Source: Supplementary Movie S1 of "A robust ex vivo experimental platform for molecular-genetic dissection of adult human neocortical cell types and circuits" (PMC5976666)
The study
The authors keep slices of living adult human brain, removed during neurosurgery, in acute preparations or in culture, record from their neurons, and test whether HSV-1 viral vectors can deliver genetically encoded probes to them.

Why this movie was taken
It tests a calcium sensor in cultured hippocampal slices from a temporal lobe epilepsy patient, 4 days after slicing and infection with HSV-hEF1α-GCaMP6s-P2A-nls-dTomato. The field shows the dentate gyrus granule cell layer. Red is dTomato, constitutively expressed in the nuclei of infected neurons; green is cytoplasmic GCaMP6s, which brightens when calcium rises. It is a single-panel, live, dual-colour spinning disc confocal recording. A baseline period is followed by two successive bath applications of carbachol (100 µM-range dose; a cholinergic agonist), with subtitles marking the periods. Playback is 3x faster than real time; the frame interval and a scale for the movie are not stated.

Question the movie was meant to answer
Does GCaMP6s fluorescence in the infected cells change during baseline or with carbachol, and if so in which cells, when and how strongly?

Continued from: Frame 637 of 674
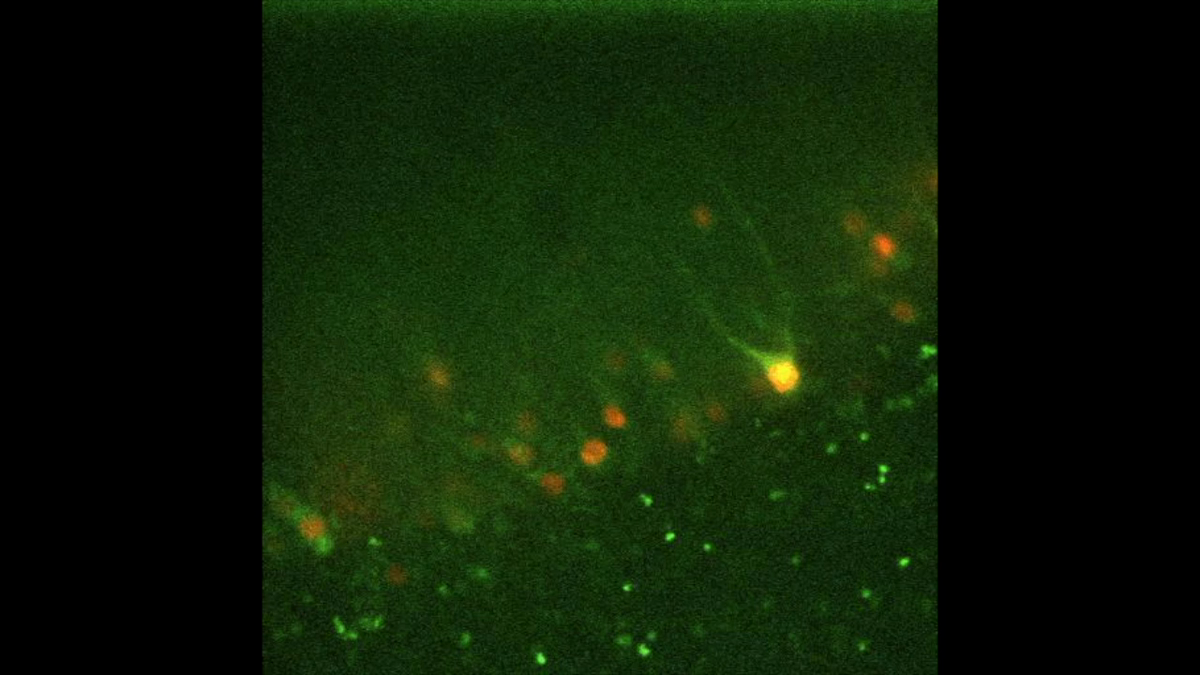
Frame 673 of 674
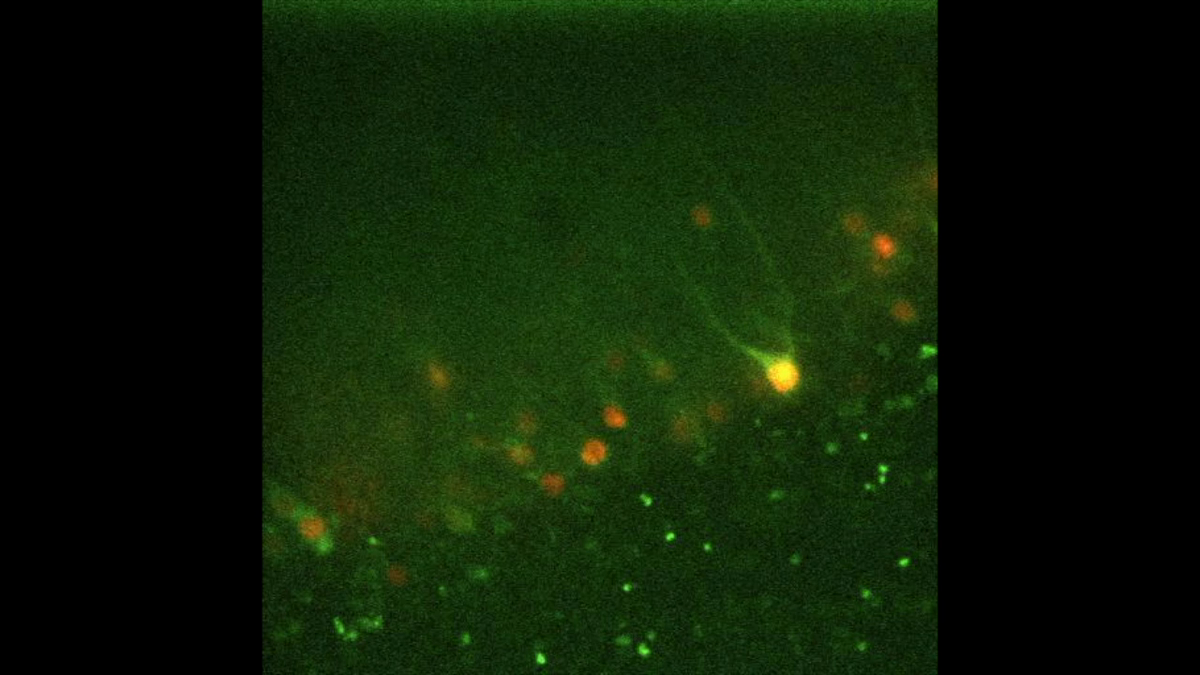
The granule neurons end the recording at rest, with no new burst in any infected cell. The far-end pair keeps its GCaMP6s rim, the strong mid-band nuclei stay nearly bare, and the bright neuron's soma and main dendrites hold level. The blurred spot between the far end and mid-band stays within its noise, so its slight clearing in my last note was not a calcium rise. The hilar-border soma is the exception: it holds a steady GCaMP6s signal about twice its level before the slow rise, so it has not fully returned to rest, probably because its calcium remains slightly raised.

Across the movie, one clear somatic transient and a few faint flashes in baseline, and a single burst in the pause, contrast with two volleys under carbachol, each recruiting around twenty cells and followed by recovery. The second volley trailed into a few bursts after its label and then the slow hilar-border rises. That supports cholinergic recruitment of these neurons by repeatable but brief firing, probably through muscarinic receptors, although without a blocker or vehicle control the receptor and the causal link remain inferred.

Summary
Dentate granule neurons normally fire sparsely. In other preparations muscarinic receptors can depolarize them, though in hamster slices carbachol barely shifted many granule cells and raised spontaneous inhibition (PMC8048473), so network effects matter too. GCaMP6s reports the resulting calcium, while dTomato marks infected nuclei.

The frame interval is not stated, so times are frame numbers; the picture updates every third frame. During baseline one dim cell fired a clear transient (peak 109), with a few faint, out-of-focus flashes and one dendrite-like streak (125). The first carbachol label began at 173; blurred cells rose at 193, the far-end pair at 197, and bursts swept to the bright neuron by 217, ending near 230 with the label still up. One cell burst alone in the pause (317). The second label began at 369; one edge cell fired at once (371), and a longer volley ran from 389 to about 473. Three cells burst again just after the label (481–493), then two hilar-border cells rose slowly. By 557 the layer was nearly quiet, and the movie ended at rest except for one hilar-border soma still raised. Probably each burst opened calcium channels, and pumps and exchangers then cleared the load.

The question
Largely answered. GCaMP6s clearly changes: one clear somatic transient in baseline, one burst in the pause, but 18 and 21 of 23 monitored cell sites in the two carbachol periods. The sites were chosen because they changed, so these are counts of responders, not a fraction of infected cells. Responders include the far-end pair, both strongly dTomato-positive mid-band cells, the bright neuron and its neighbour; cells beyond it joined only in the second period. On display values most bursts reached roughly two to six times the background-subtracted resting signal, and half-decayed in about six frames. The brightest somata hit the display ceiling, so their peaks are lower bounds, and this is not a calibrated ΔF/F. The tissue did not move and silent nuclei stayed steady, arguing against focal shift. Frames 1, 217, 391 and 557 show rest, response, repeat and recovery.

Without a vehicle or antagonist control, and with label timing not necessarily matching drug arrival, causation remains inferred.

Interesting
First, the same cells fired in a new order. Among 16 cells active in both volleys, the two orders were unrelated (rank correlation about 0). The first volley followed position along the band (0.81) within 24 frames; the second did not and lasted over 80. Drug arrival may have shaped the first, and shifting network input the second. I am fairly sure of the reordering, less of the cause. Repeating carbachol with and without glutamate and GABA receptor blockers would test it.

Second, the first volley ended while the label remained, yet in the second period two cells beyond the bright neuron burst twice under one label. Afterhyperpolarization, inhibition, reversible desensitization or drug dilution could end the first. The pause is clear, the mechanism is not. Patch recording under measured, constant carbachol, with blockers, would separate these.

Third, two distant hilar-border cells brightened together after the second label and decayed nearly three times more slowly than the granule-layer bursts. They could be interneurons, which M1 receptors excite in the mouse hilus (PMC5543060), or glia. The shared slow time course is clear, the identity a guess. Staining for interneuron and glial markers after imaging, with an M1 blocker during it, would test it.

